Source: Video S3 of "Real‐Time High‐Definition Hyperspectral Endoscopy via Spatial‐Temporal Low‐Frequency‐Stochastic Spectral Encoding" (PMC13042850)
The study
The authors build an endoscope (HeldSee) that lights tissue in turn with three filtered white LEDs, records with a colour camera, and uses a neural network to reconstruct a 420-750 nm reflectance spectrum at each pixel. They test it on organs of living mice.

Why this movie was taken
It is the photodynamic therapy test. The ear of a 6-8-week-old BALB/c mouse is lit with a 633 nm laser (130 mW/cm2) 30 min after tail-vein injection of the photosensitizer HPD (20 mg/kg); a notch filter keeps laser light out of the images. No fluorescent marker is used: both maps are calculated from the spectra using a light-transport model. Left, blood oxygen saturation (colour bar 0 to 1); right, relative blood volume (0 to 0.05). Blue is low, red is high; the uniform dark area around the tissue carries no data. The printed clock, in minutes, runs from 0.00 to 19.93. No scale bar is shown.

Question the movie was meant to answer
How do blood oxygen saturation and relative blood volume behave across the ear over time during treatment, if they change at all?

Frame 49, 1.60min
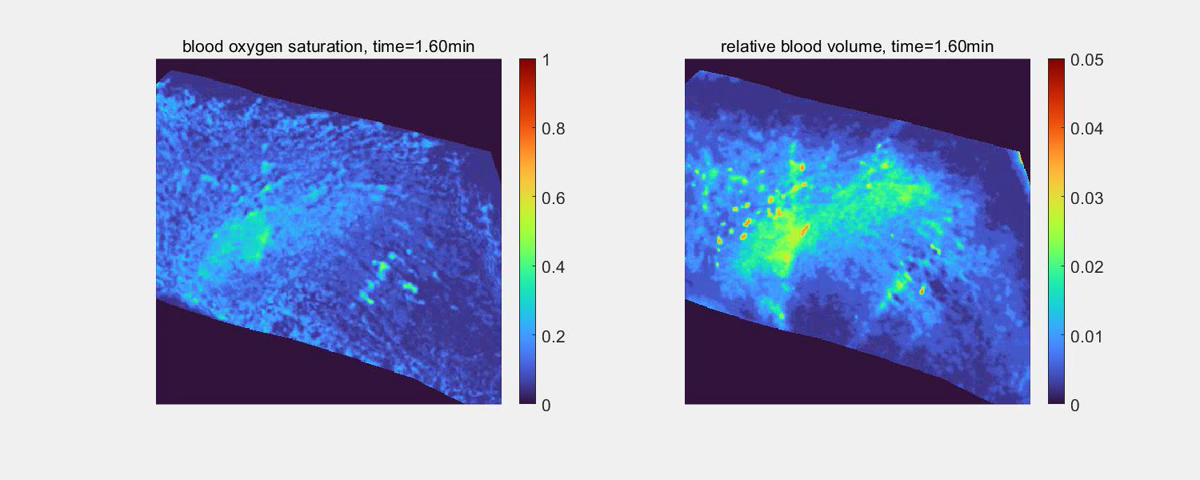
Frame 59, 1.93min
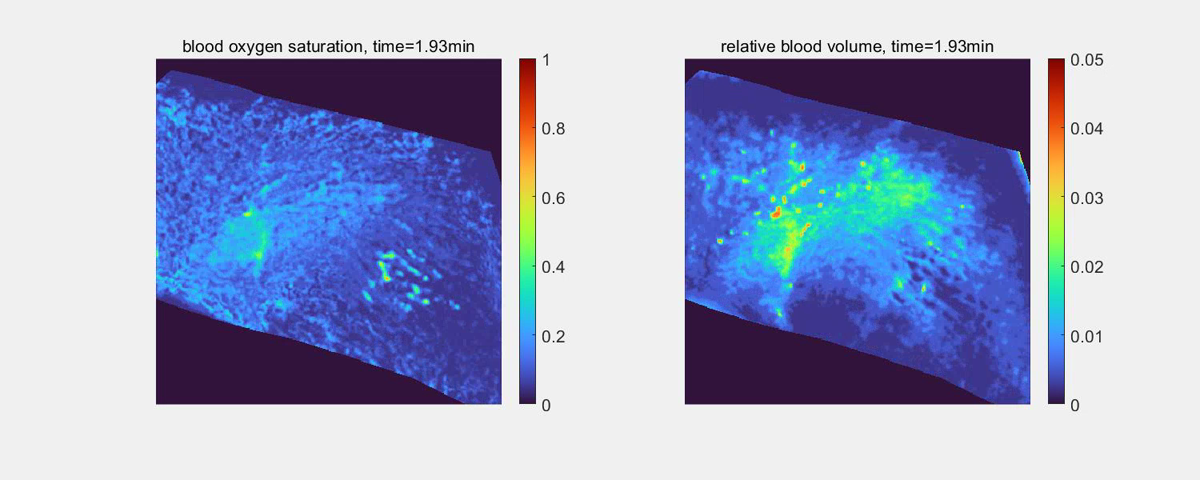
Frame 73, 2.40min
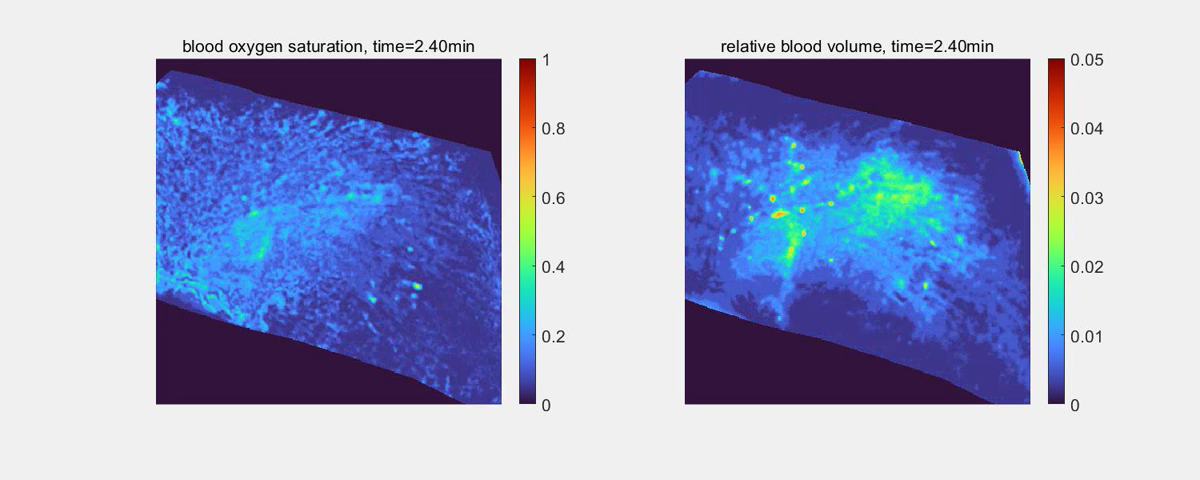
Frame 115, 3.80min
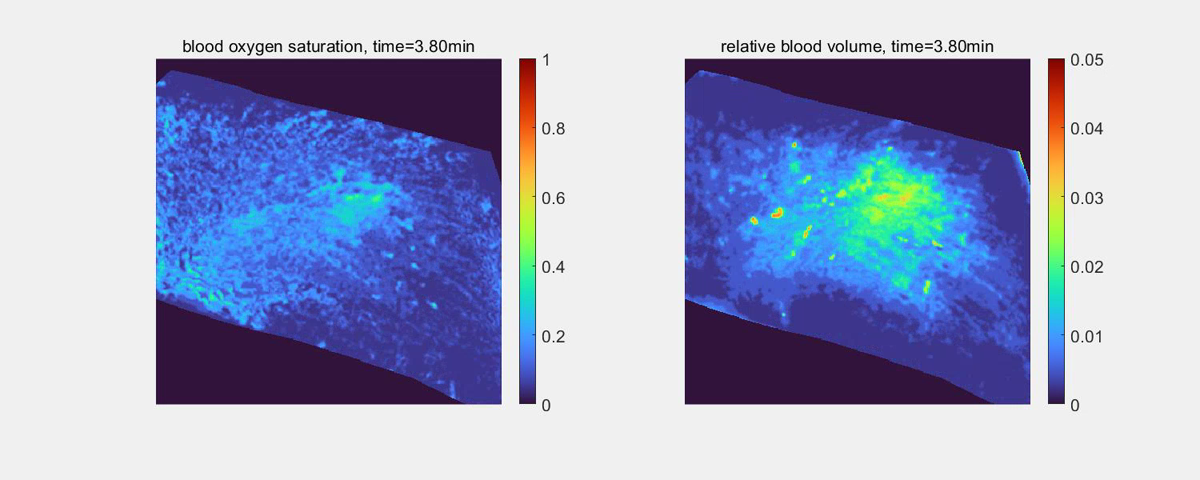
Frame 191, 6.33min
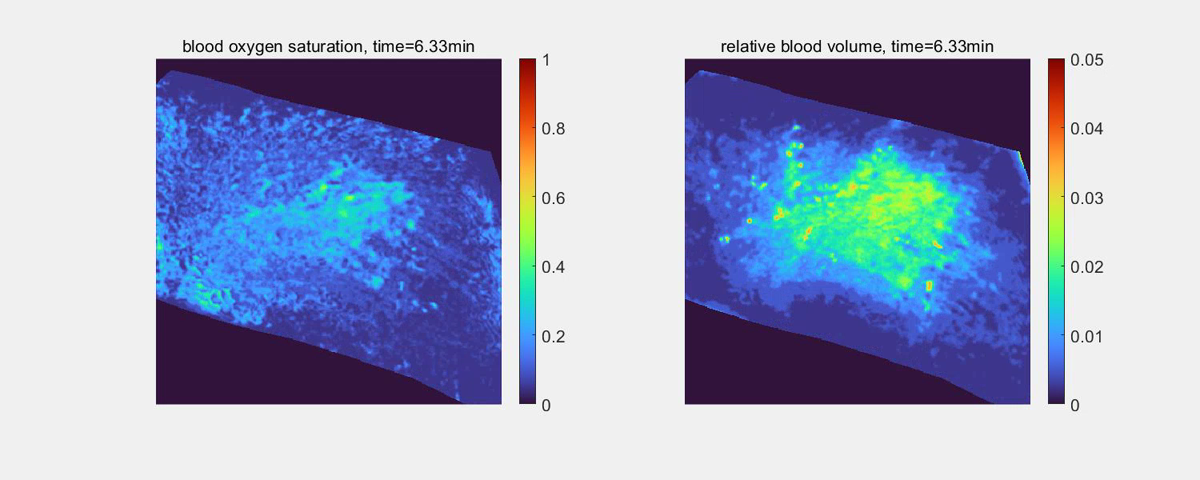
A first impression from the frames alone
Blood returns first in the tissue between two failing trunks, not along the trunks. Seen: when both trunks have faded, this bed still holds about 0.0185 blood volume. It then rises to about 0.022 by 3.80 min and about 0.024 near 5 min, and the filled zone spreads toward both trunks, while the thick end of the right trunk and the corresponding end of the left trunk stay nearly empty. Inference: simple reopening of the visible trunks from those ends would fill them first. Retrograde venous filling, collateral inflow from outside the lit field, congestion behind blocked outflow, or leakage from damaged vessels fit better. The direction of flow and the identity of the trunks as arteries or veins are not shown.

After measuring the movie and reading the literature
Treated ear refills patchily, tissue before large vessels
In one mouse ear whose blood signal faded within about two minutes of light treatment, a central patch never emptied, and the signal then rose again in and below that patch, reaching the left side one to two minutes later, while the visible ends of the two large vessels stayed almost empty.

The tests that would identify the cause (flow direction, vessel identity, leakage, a control or second ear) cannot be run on this material. What follows is one movie of one ear.

When the laser acts on the sensitised ear, the blood signal fades over about two minutes, but unevenly. A bed between the oblique branch and the right trunk keeps a relative blood volume of about 0.0184 and then rises to 0.0223 by 5 min, against noise of 0.0004. Across the field, 66 of 297 blocks gain more than 0.003 between 2.4 and 6.33 min, 65 of them beyond three noise SD, while 35 lose blood signal. The event is real in the pixels.

The reader's wording needs adjusting. The core mainly retains blood; the larger gains lie below and to the right of it. Spread is mostly leftward and downward: all 14 rising blocks on the left cross the threshold after the right-hand median, 4.22 against 2.93 min. Part of this delay is that the left trunk is still draining until about 4.2 min, and the left then turns up almost together, so I claim an order and not a travelling front. The right trunk moved about 15 pixels early on. Followed with that motion, its middle refills with the surrounding tissue and its ends stay near the lookup floor. I first read this as the trunk leading; the direct test went the other way. Its 7 rising blocks reach half-rise at 3.83 min, against 3.40 min for 30 blocks off the trunk. That supports 'tissue before trunk', by a small margin.

Simple refilling from the visible ends is therefore disfavoured. Most of the gain is nominally deoxygenated, in 59 of 66 blocks, but treatment consumes oxygen and the two fitted quantities are coupled, so this does not separate venous from arterial supply. Early rises at the ends could hide at the floor. Leakage and optical artefact, including photosensitizer fluorescence, remain open.

The paper reports the small average recovery, shows the patch at 2.5 and 9 min, and marks a restored vessel at 9 min, probably on the same trunk; it proposes that micro-thrombi wash away. It does not describe the order. The nearest known result is reversed, deoxygenated venous flow at five minutes in mouse-ear tumours under Tookad treatment. What is left is a map of uneven refilling in one normal ear: a new case of a known kind, route untested.

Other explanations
1. Reopening of the original trunks by washing away micro-thrombi (authors' view), about 20% as the full account. For: the middle of the right trunk refills (7 of 9 blocks); the authors' arrow at 9 min marks a restored vessel about there; the left trunk refills at 7-15 min. Against, for the early phase: visible ends stay near the floor, the trunk line lags its neighbours and gains no ridge except near 0.2.

2. Reversed venous or collateral filling as the specific route, about 20-25%, nested in the best explanation. For: reversed venous flow seen directly at 5 min of PDT in mouse-ear tumours (PMC2858664); mostly deoxygenated gain. Against: no flow direction or vessel identity; in that study surrounding vessels stayed normal.

3. Leakage or bleeding, about 10%. For: diffuse and lasting. Against: core falls back from 0.0223 (5 min) to 0.0196 (9 min), though it is 0.0217 at 15 min, so not decisive.

4. Artefact (deformation, HPD fluorescence outside the notch, lookup ambiguity), about 15%. For: early 14-16 px displacement; coupled B and sO2; ear modelled as a 5 mm block; HPD not in the model; no control. Against: little motion in the window; weak relation to starting B (r 0.30); order survives without denoising. Not excluded.

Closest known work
Nearest: PMC2858664 (opened, passages read). Tookad vascular PDT in mouse-ear tumours: arterial flow collapses at about 60 s, reversed venous flow at 5 min, deoxyhaemoglobin accumulates while capillaries stay open. Same: ear, minutes scale, deoxygenated blood in the bed after feeder failure. Differs: tumour, drug, flow directly measured. Left as new: a map, in one normal ear under HPD, of where blood signal stays and in what order it returns; flow is not measured.

PMC2376337 (opened, passages): Photofrin tumour PDT, ischaemia then reperfusion chiefly after light; here the rise comes during treatment.
PMC7353010 (opened, passages): flow fluctuates during illumination, reversible stasis at high irradiance; tumours.
PMC5288644 (opened, passages): chlorin-e6 PDT of mouse-ear tumour, thrombosis, stasis, hyperaemia, haemorrhage; outside vessels may re-perfuse.
PMC12946672 (opened, passages): hyperspectral sO2 maps in vascular PDT; little recovery at high irradiance.
PMC2362794 (opened, passages): BPD-PDT in rats; normal vessels narrow without stasis.

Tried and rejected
- Right trunk's middle leading the refill (my own first reading): rejected; its 7 rising blocks are later than 30 off-trunk blocks (3.83 against 3.40 min).
- Trunk filling outward from its middle: not claimed. The ends rise by only 0.0003-0.0014 from a minimum near the floor, so their half-rise times are unreliable.
- Return of a sharp right-trunk ridge: not seen; contrast after 2.4 min is near zero or negative except near position 0.2.
- Radial front from the core: rejected (r 0.03). Smooth leftward front: not established; left side turns up together. The fit of 56 px/min is dropped.
- Motion as the cause of the patch: not supported for 2.4-6.33 min, but early displacement is large.
- Fixed brightness bias: weak relation. Repeated frames: none.
- First motion script failed and was replaced. Unregistered profiles and three-segment averages mix filled and empty tissue.

